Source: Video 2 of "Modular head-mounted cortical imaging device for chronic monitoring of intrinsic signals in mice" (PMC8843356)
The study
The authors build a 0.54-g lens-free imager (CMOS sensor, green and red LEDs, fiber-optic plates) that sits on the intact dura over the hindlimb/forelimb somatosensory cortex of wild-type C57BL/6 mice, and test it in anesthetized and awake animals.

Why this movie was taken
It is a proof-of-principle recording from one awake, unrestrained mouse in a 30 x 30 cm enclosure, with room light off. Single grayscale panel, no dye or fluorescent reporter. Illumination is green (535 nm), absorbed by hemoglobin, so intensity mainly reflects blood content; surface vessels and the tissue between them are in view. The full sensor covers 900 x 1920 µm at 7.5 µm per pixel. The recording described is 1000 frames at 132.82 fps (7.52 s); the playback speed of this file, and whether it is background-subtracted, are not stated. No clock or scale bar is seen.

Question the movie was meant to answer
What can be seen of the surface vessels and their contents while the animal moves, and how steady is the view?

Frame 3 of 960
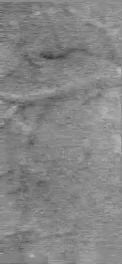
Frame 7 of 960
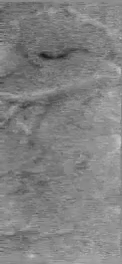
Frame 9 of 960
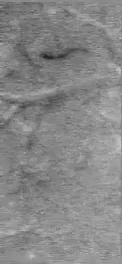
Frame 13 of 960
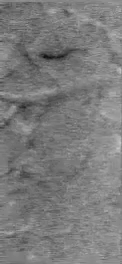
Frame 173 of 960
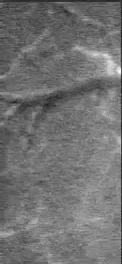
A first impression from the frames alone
Flow nearly stalls while the vessel fills with cell-poor blood: possible plasma skimming at an unseen upstream fork. Seen: packets slow from about 2 to about 0.5 mm/s as the bend turns steadily paler. The pale column is then carried downstream (frame 247), and darker blood refills the vessel. Slowing and paling pair again, more mildly, at frames 815-860. Established: at a diverging fork, the branch that takes less of the flow receives disproportionately few red cells. Inference: one upstream narrowing or squeeze could therefore cause both the slow flow and the loss of red cells. That would make this an arterial-side branch, pial or dural, rather than a collecting vein. A white-cell plug or pressure from the implant remains possible. Speeds assume one movie frame per camera frame.

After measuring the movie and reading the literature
Pale, probably cell-poor blood in a slowed artery
In one small surface vessel of one awake mouse, probably an artery, blood slowed about four-fold for roughly half a second while the vessel filled with pale, probably red-cell-poor blood that was then carried downstream; why this happened is not shown.

What could not be tested comes first. The proposed cause, unequal sharing of red cells at an upstream fork, needs a view of that fork and labelled plasma; this movie has neither. The one general test available, whether speed and paling go together through the movie, did not beat chance for such slow signals, and the middle third does not follow the rule.

What is seen is still clear. One vessel enters at the right edge, bends and runs left. Its blood slows from about 2.3 to about 0.5 mm/s around frames 150-225 and then recovers. Meanwhile the bend turns steadily paler. The pale stretch then travels along the vessel with a front and a tail, and darker blood follows. Moving edges mean that the vessel's contents changed. Fewer red cells is the likeliest reading, but it is inferred.

The vessel is probably an arteriole. Three readable side vessels flow the other way, towards the trunk, in 11 of 11 windows each, and the trunk flows out to the right in 10 of 11. Four other paths were unreadable. In the paper's red-light maps the trunk shows and this vessel is not evident, at low resolution.

The pairing of slow and pale is weaker than the first reader thought. Of three slow spells, two paled (145-240 and, mildly, 805-870) and one did not (421-480). Of three pale spells, one came at full speed (637-709). Neighbouring vessels may also have slowed somewhat in the main episode, although shorter windows give about 3 mm/s in two of them while this vessel read 0.8. The entry began to clear at or before the visible speed-up, so the order of events does not favour one cause. The front and a stripe ahead of it also moved at different speeds for a time (0.9 and 0.5).

One correction: frame 271 was subtracted from all others. The short dark segment is a negative print of the pale column lying there at that instant. Two of my own arguments are withdrawn: constant width, which rested partly on that ghost, and the timing of recovery. Steadiness of view in the main episode was not measurable.

The paper marks the vessel as ROI 4 and its kymograph shows the band, without comment in the results or discussion. The nearest opened paper shows slower, cell-poor branches in human retina. What remains new is one time-resolved episode in one brain-surface vessel. Skimming is possible, at about one in three; an upstream plug or squeeze would look the same.

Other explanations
1) Upstream partial plug or squeeze that both slows flow and holds back red cells: 25%. Same appearance; not distinguishable here.
2) Wider pressure drop or movement effect: 15%. FOR: in a check neighbours read slower in or near the episode than later (upper-right vessel 2.3-2.7 then 3.5-4.0; ROI 2 2.0-3.0 then 4.0), and the trunk was relatively dark then. AGAINST: in shorter windows ROI 2 and the trunk branch read 3.0-3.2 while this vessel read 0.8; so any shared drop was smaller, but speeds above 2.5 are imprecise and the upper-right vessel was unreadable at 145-195.
3) Optical effect of slow blood (clumping or orientation): 10%. Against: no paling in the 421-480 slow spell; column stays pale at 1.5-2 mm/s.
4) Cell-poor blood arriving by coincidence: 8%; the fast pale spell at 637-709 is in its favour.
5) Narrowed lumen alone: 5%. Against: edges travel. Width not decisive.
6) Display artefact: 2%. It explains the dark ghost and falling frame mean, not moving edges.

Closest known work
Nearest opened: PMC3935927 (passages), label-free human retina: at forks, daughters without dark cell aggregates were slower (plasma gaps 0.64 against 1.12 mm/s). Same: slow branch with cell-poor content, no label. Differs: retinal capillaries, compared between branches. Left as new here: 1 time-resolved episode in 1 larger brain-surface vessel in an awake mouse; the rule itself is old.
PMC7571285 (passages): microchannel networks; red cells generally enter the higher-flow branch, with reverse cases. In vitro, capillary size.
PMC6277127 (passages): simulated plasma skimming in mouse cortex; steady-state, not an event.
PMC4552763 (listing only, not opened): simulations in which all cells may enter one branch.
PMC8843356 (source, opened): plots the band, does not discuss it.

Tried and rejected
Splice at frame 271: rejected, it is the reference frame. Duplicate kept frames: none. Width as proof of a constant lumen: withdrawn, circular. Timing of entry darkening as support: withdrawn after a check. 'Neighbours unaffected': narrowed, they may have slowed partly. Naive speed-paling correlation (p 0.0002): did not survive circular shifts. Drift: 0.3 px or less after 271, unmeasured before. Absolute haematocrit: impossible in a reference-subtracted, rescaled file. Flow beyond the downstream node and in the lower vessels: unreadable, so a diverging downstream tree was not shown. Nine searches of open titles and abstracts found no matching event.

